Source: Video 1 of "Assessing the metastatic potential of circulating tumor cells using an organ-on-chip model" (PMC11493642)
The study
The authors grow human microvessel networks in a microfluidic chip, add subpopulations of the A549 lung cancer cell line, and study how these behave in the vessels and affect the vessel barrier. Endothelial cells (usually HUVECs) and lung fibroblasts self-assemble in fibrin gel inside a round central chamber, 2 mm across, with two adjacent microchannels for medium or cancer cells. Trapezoidal micropillars separate chamber and channels.

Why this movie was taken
It is a dye test of the network. 70 kDa RITC-dextran (red) was added to one reservoir shortly after imaging began; red reports where the dextran is, and the cells are not described as labelled in this movie. Single panel, EVOS M7000 microscope. The methods give one image every 10 s for 3 min, which fits the 19 frames; the printed clock (00:00 to 03:00) is labelled hh:mm but is probably min:s. Scale bar 200 µm. The endothelial cell type, and whether cancer cells are present, are not stated for this movie.

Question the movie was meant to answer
Where does the dextran go in the chip after it is added, and how does its distribution change over time?

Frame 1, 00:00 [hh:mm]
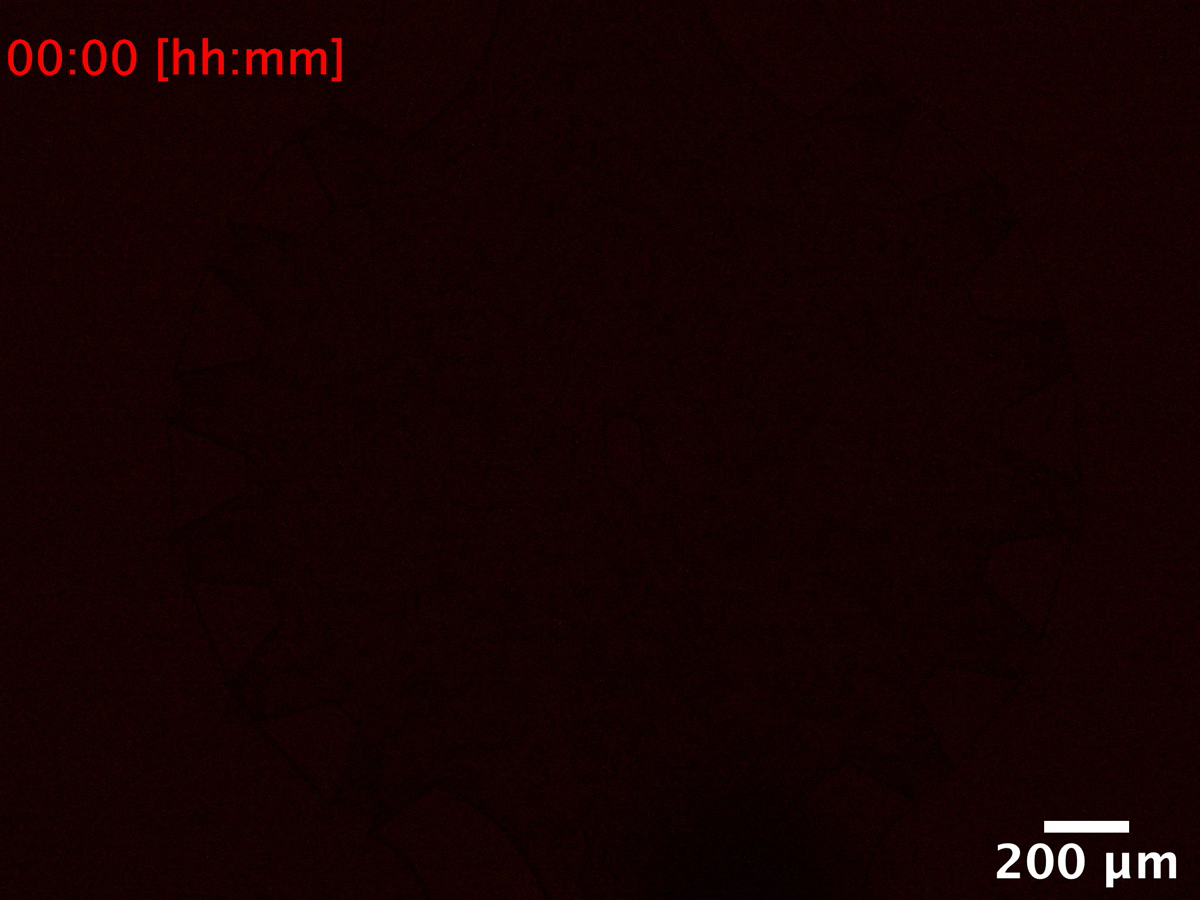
The system is a self-assembled human microvessel bed in a 2 mm fibrin chamber. In such cultures, endothelial cells (probably HUVECs here) join into branching tubes and hollow out lumens, while lung fibroblasts supply growth factors and matrix that stabilise them. Where tubes open through the gaps between the micropillars, fluid can pass from the side channels into the lumens, driven by pressure differences between reservoirs.

The 70 kDa dextran, close to albumin in size, will test two properties. If lumens are open and connected, dextran should trace a branching pattern; if endothelial junctions seal well, the surrounding gel should stay dark at first. Diffusion alone would carry a molecule this size only about 100–200 µm in 3 min, so rapid spread across the chamber would imply flow, through vessels or through the gel itself.

For now the network is at baseline, with no detectable dextran in it. The recorded frame is almost black, and brightening reveals only faint, noisy background that outlines the pillars and a slightly darker, textured cell-filled gel between them. No channel is filled and no vessel stands out, so this frame cannot yet show whether lumens exist, connect or leak.

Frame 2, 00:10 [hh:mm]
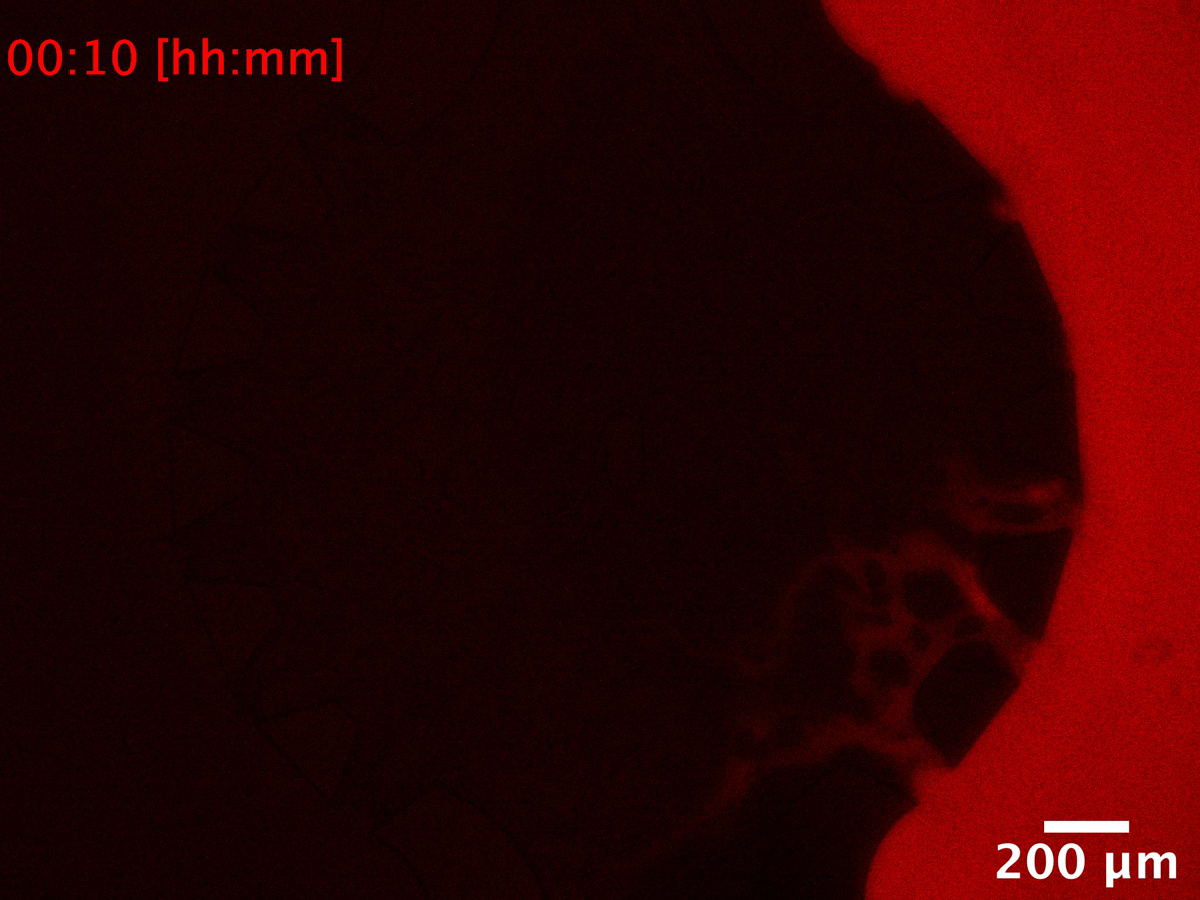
Part of the endothelial network is already carrying fluid. Dextran has filled the adjoining side channel and entered the chamber through a few neighbouring gaps between the micropillars, where it traces joined branches around small dark islands of gel. This shows that open, interconnected lumens exist in this sector and that their mouths open to the channel.

The leading branches reach roughly 700 µm inward within at most 10 s (taking the clock as min:s). Diffusion would move this dextran only about 30 µm in that time, so flow must be carrying it, probably driven by the higher fluid level after dye was added to the reservoir.

Entry is uneven: one gap farther along the same side shows only a short stub of dye, and others almost none. Their vessels may be closed, narrow or simply not yet reached. The islands stay dark, so the gel is not flooding, but 10 s is too short to judge the barrier. Dextran has not reached the opposite side.

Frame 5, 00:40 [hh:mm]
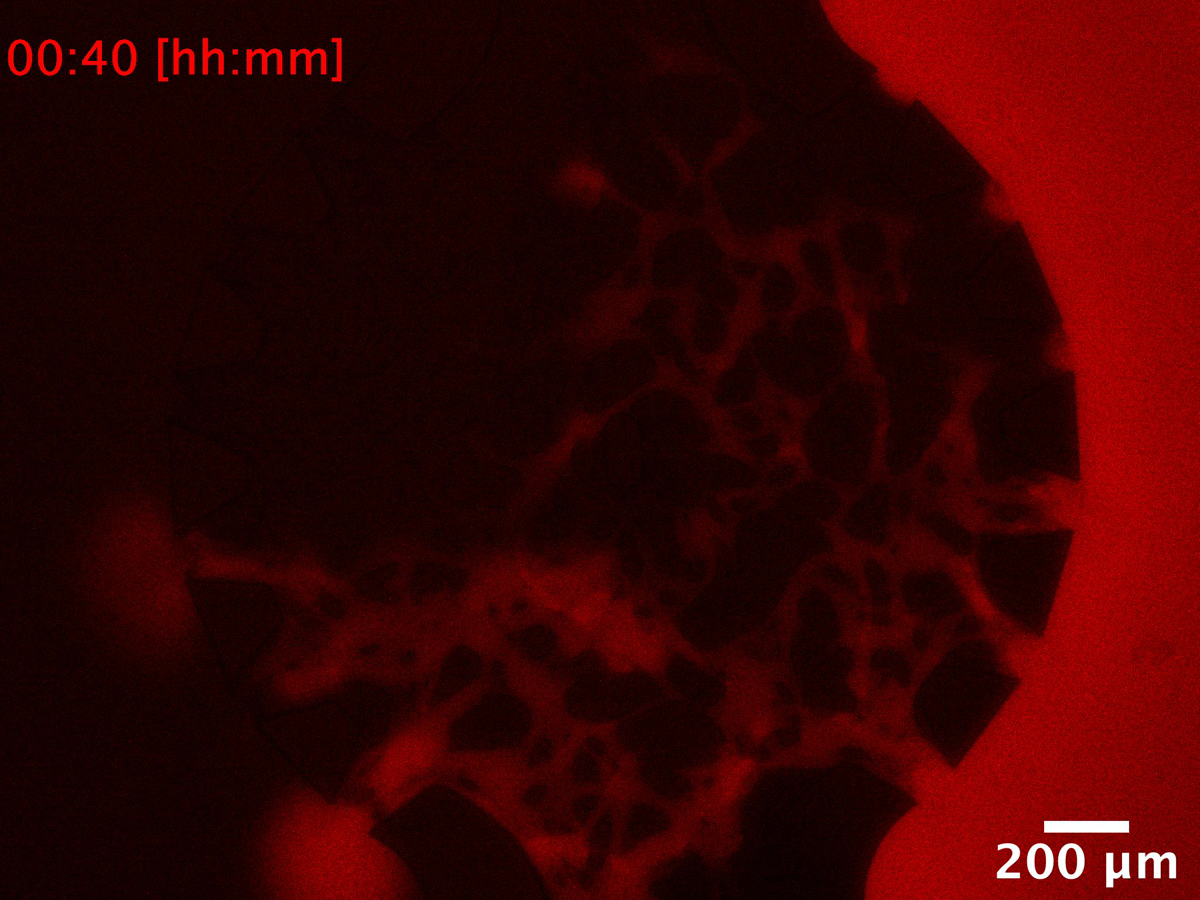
The microvessel network now carries fluid from one side of the chip to the other. Dextran crosses the chamber through joined branches, leaves by one far-side gap at about 20 s and a second by 30 s, and spreads as growing plumes in the opposite channel. The front covers roughly 700 µm in 10 s, so pressure-driven flow still dominates over diffusion.

The upper branches fill from inside the network, through vessels linked to a mid-side gap. The gaps nearest them still hold only short stubs, so few of those vessels seem to open directly to the channel. Between 30 and 40 s fewer new branches fill, and the far upper quadrant stays dark, perhaps because its vessels are poorly connected or face little pressure difference.

Gel islands remain dark, so no widespread leak is visible yet. The broad patch below the chamber centre, first seen at 20 s, roughly triples in area by 40 s as neighbouring branches fill around it. Small dark islands appear within it, which suggests a wide lumen crossed by overlapping vessels, though a local leak is possible.

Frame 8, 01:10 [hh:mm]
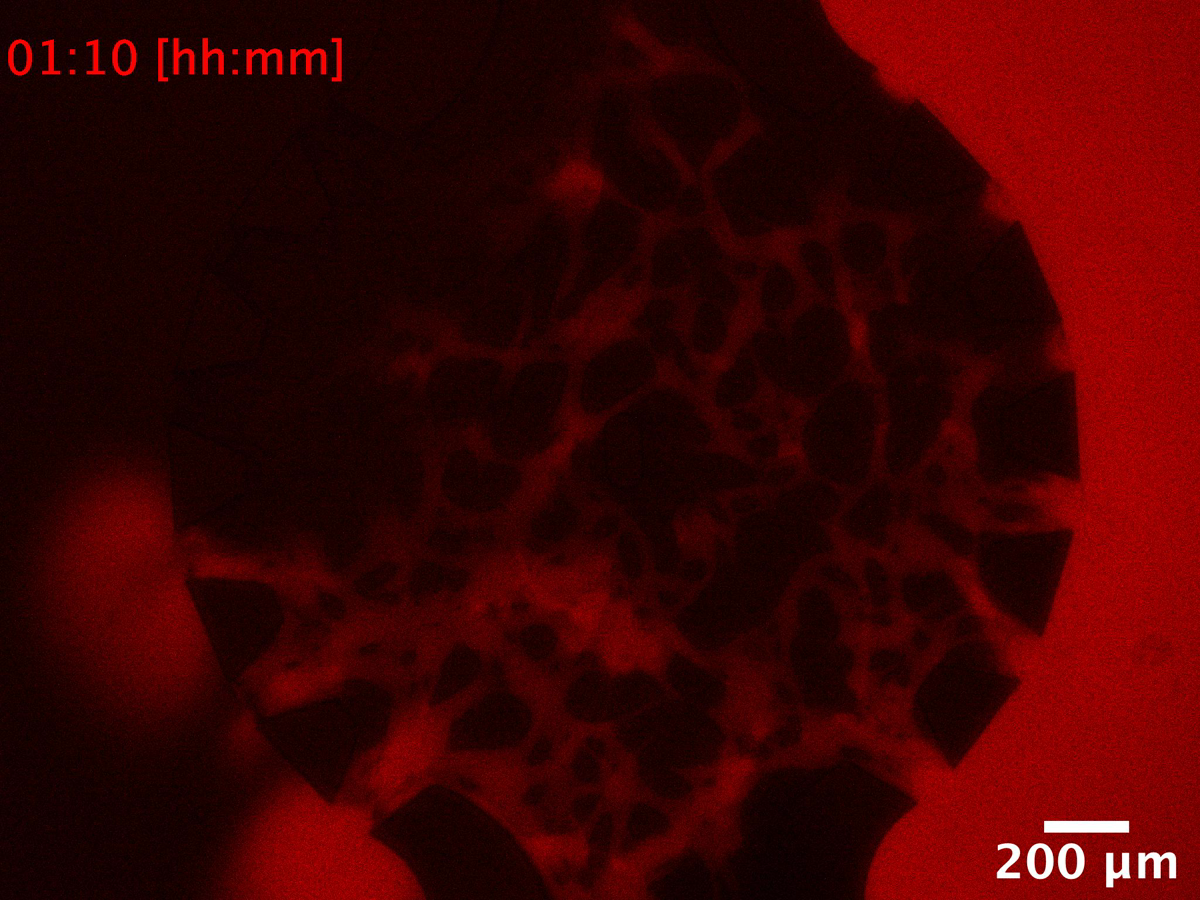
The network's slower-filling vessels are now being perfused. From about 50 s, dextran moves from the branches already filled into loops in the inner part of the far upper quadrant, and by 60–70 s some of these join the lower crossing route. I earlier suggested poor connection there, but these inner vessels are connected and probably just take less flow through narrower or longer paths. Branches toward the top of the chamber also fill farther, and by 70 s a faint, diffuse signal spreads some 150–200 µm beyond the bright upper node. The outermost vessels near the far upper pillars remain dark.

Outflow continues: both far-side plumes enlarge, and a weaker third one appears at the gap between them from about 50 s. Dye reached the inside of that gap only at about 40 s, so late arrival, perhaps with a narrow opening, explains its delay.

At two upper near-side gaps, dye creeps only about 10–30 µm farther inward in 30 s, no faster than diffusion, until it meets dye from the network. It is probably soaking into gel or blind stubs there.

Most gel islands stay dark with clear edges, even small ones. In 30 s free diffusion would carry this dextran roughly 50 µm, so the endothelium is probably slowing its escape, although subtle leakage cannot be excluded. The central patch widens only slightly more, which favours a wide lumen or overlapping vessels over a fast leak.

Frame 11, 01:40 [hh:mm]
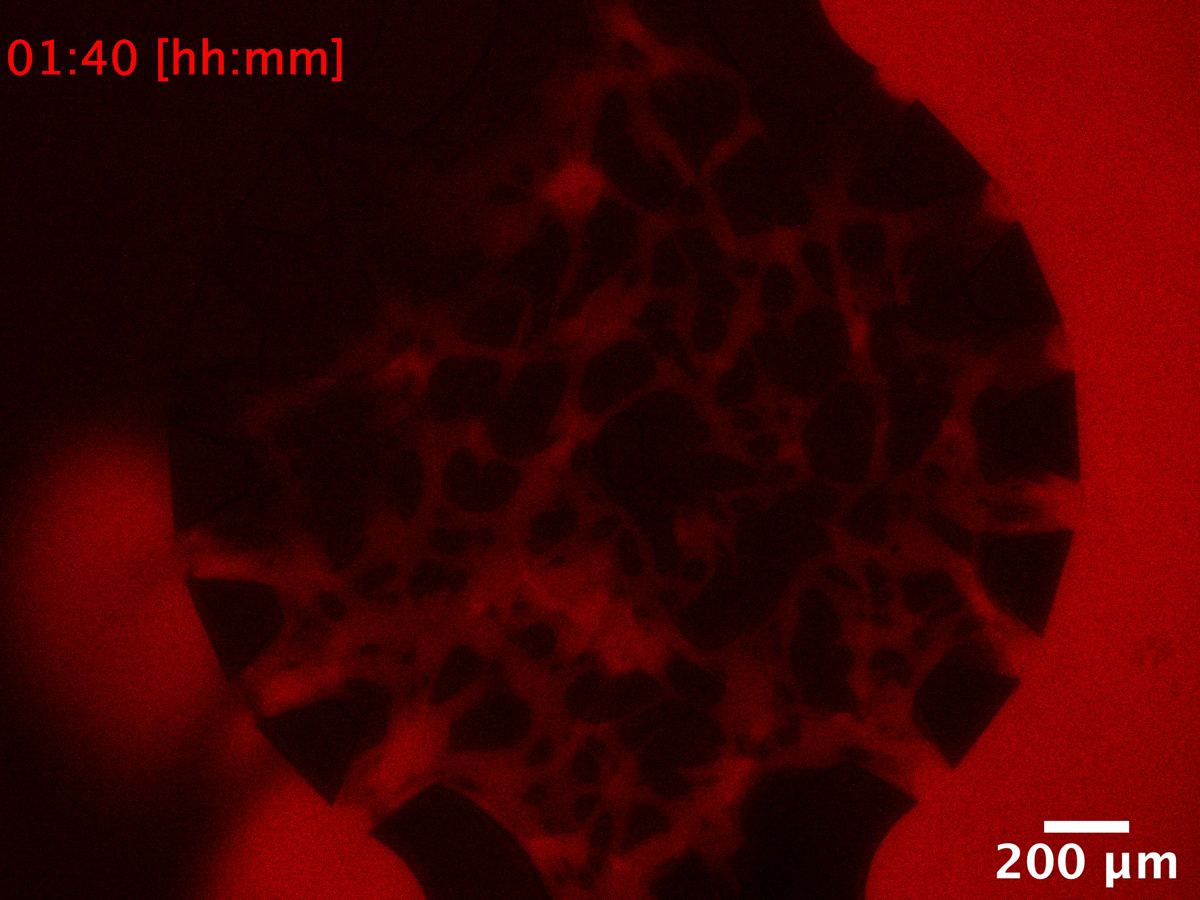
The endothelial network is now recruiting its most slowly supplied vessels. By 80 s, a faint front has run out of the filled inner loops along a vessel heading for the far upper pillars, reaching most of its roughly 400 µm length. From about 90 s a thin branch turning down beside the pillars begins to fill too. The faint leading edge covers some 240 µm in 10 s, about a third of the first front's speed but well above diffusion, and the vessel then brightens only gradually, so weak flow through a long or high-resistance path is likely. These outer vessels, dark until now, are at least partly connected. Beyond the bright upper node, a diffuse signal around small dark islands spreads to roughly 250–400 µm, probably through fine or overlapping vessels. No dextran leaves through the upper gaps yet, so they could be closed or just not reached.

Both main far-side plumes keep widening, showing continued outflow. The third is no longer weak: it strengthens steadily and starts to join its neighbours.

Gel islands among the first-filled vessels are still dark after about 90 s and have not brightened measurably since 40 s. Free diffusion could cover roughly 90 µm in 90 s, wider than many of them. This strengthens the case for an endothelial barrier, although slow leakage could still be missed.

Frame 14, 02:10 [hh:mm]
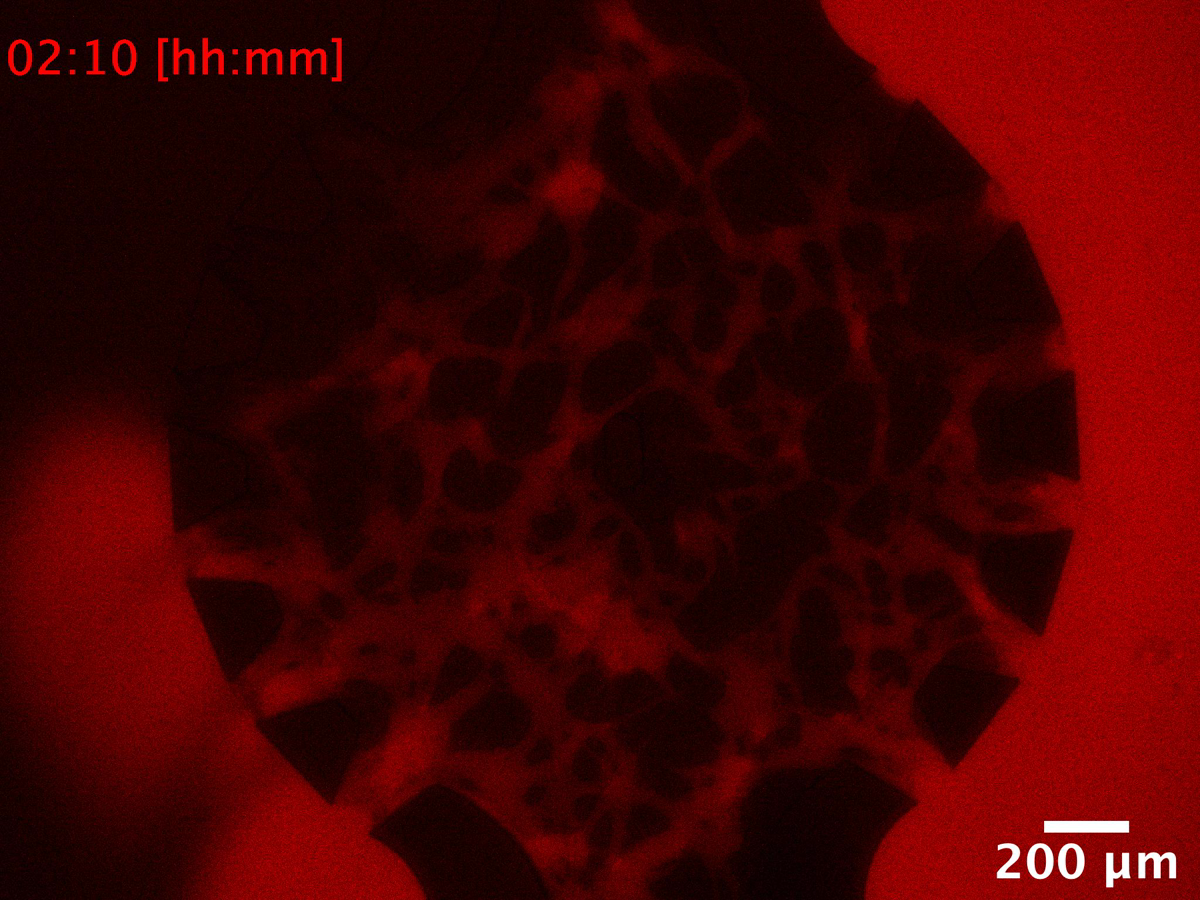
The network is still extending perfusion into its slowest branches, mainly at its upper far edge. The diffuse signal that had already spread beyond the bright upper node advances another 100–250 µm along the side facing the far upper pillars, its faint edge now roughly 400–600 µm from the node. That is too far for diffusion in 30 s, so weak flow probably carries it. Lower on the far side, the vessel heading for the pillars gains signal, and the branch running down beside the pillars becomes clearer, apparently joining it to the lower outflow route. That link would give its fluid an exit without using the upper gap ahead of it, whose interior stays nearly dark.

On the near side, dye keeps building up in the upper gaps and meets signal spreading outward from the network, without a sharply bounded vessel between them. Slow seepage through gel or blind vessel ends is a likely reason.

The first-filled vessels change little, suggesting near-steady filling. In the far channel the outflow plumes broaden and increasingly merge, so transport across the network continues.

Most gel islands keep dark centres and clear edges after roughly two minutes, again consistent with a retaining endothelium, though slow leakage remains possible.

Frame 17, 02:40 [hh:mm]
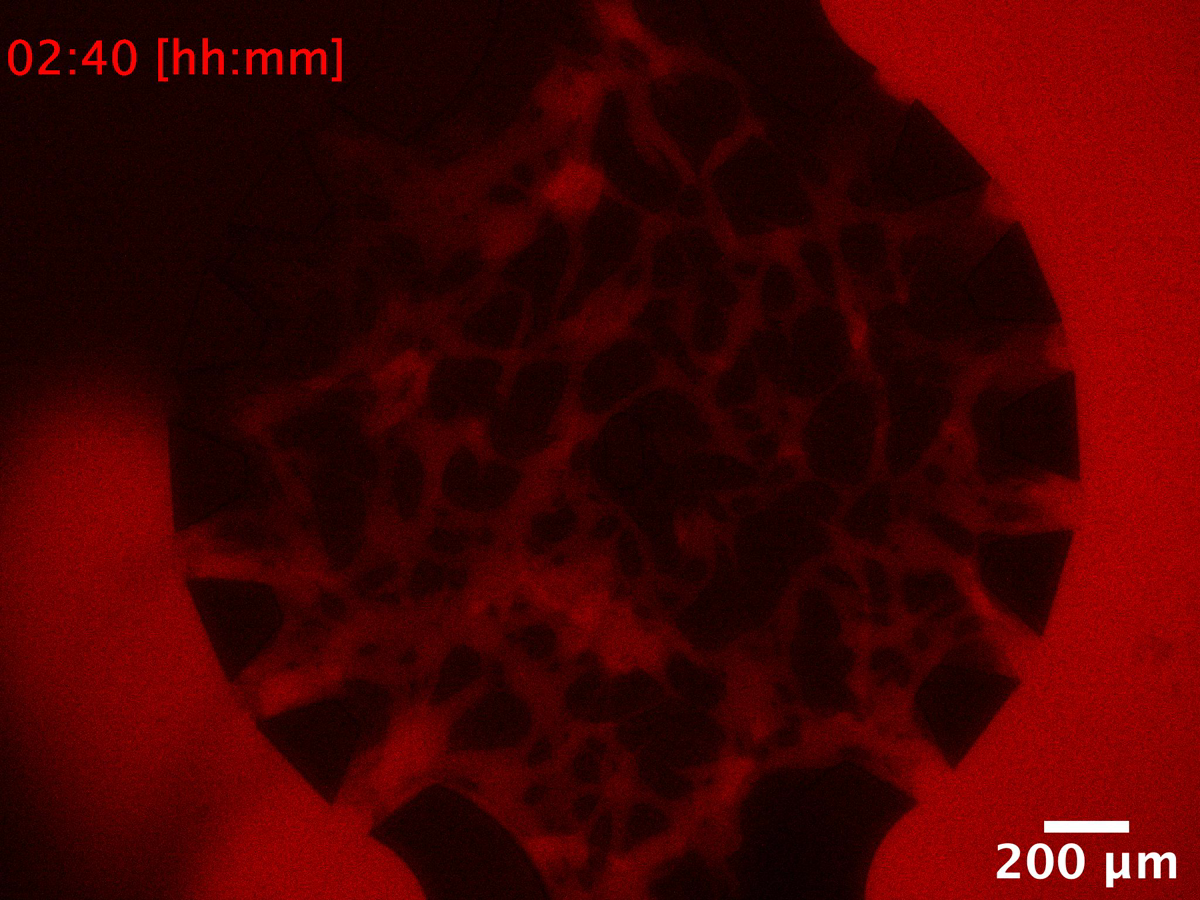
The network is settling toward steady perfusion: between 130 and 160 s few new vessels fill, and the main change is dextran accumulating beyond the outlets. The plumes in the opposite channel broaden and the dark wedge between them fills further, so lumens still deliver dye across the chamber. The merged plume's upper edge advances about 70 µm in these 30 s, much the same pace as in the previous interval, while the area below it fills in; steady supply with slow drift along that channel would explain both.

The slowest vessels still gain dextran. At the upper far edge, faint branches near the pillars and small loops between them and the inner network become clearer, outlining more dark islands. Supply there is weak but continuing. Still no plume emerges from the two highest far gaps, so these vessels probably lack open mouths there or drain elsewhere. The merged plume now overlaps the mouth of the next gap down, but that gap's interior stays almost dark, which argues against outflow through it.

First-filled vessels hold nearly steady, and most islands between them keep dark centres after about 150 s, when free diffusion could cover roughly 110 µm. This again favours a retaining endothelium, but slow leakage needs a longer, quantified recording.

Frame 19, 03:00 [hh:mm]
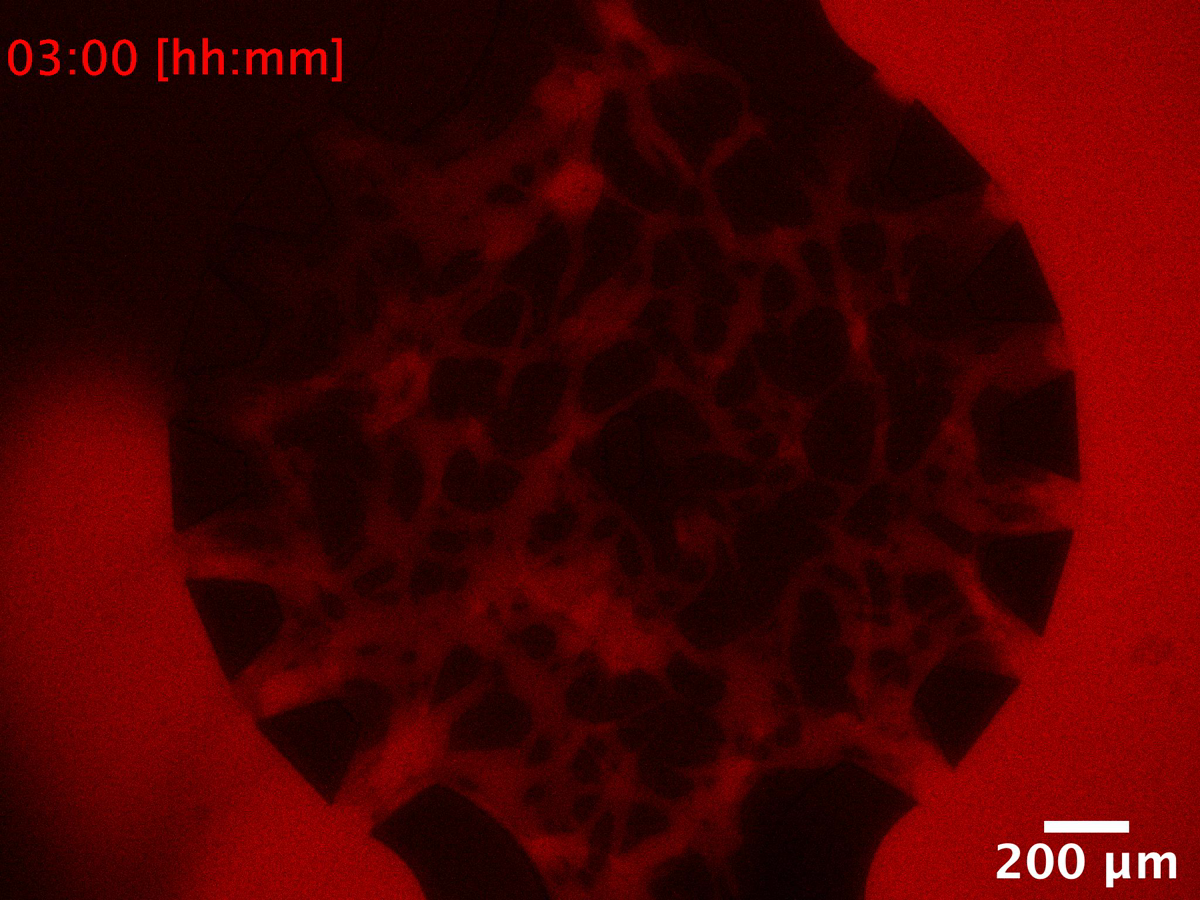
The network has reached near-steady perfusion, and the remaining change is mostly in the opposite channel. Dextran leaving the lower outlets has merged into an almost continuous pool, whose upper edge advances by about 50 µm in 20 s. Diffusion alone could cover roughly 45 µm in that time, but the edge has kept this pace for about 100 s instead of slowing as a purely diffusing front would. Vessels therefore probably keep pushing fluid into the pool from behind, with mixing blurring its edge.

The first-filled lumens hold their outline and signal, and the upper far loops gain only slightly. No plume emerges from the two highest far gaps even now, making open, well-supplied mouths there unlikely within this window. On the near side, diffuse dye now bridges two upper gaps and the network, probably by slow seepage through gel or blind vessel ends.

Over three minutes, the endothelial cells thus behave as one connected vessel bed, with resistance apparently setting the filling order. Islands among the vessels filled by 40 s have since gained only about 7% of the surrounding vessel signal, little more than the cell-free pillars, even though widefield blur would tend to brighten them. This supports dextran retention. Islands beside the late-filling vessels gain more, which blur or some leakage could explain. Permeability itself still needs a longer series with calibrated intensities.

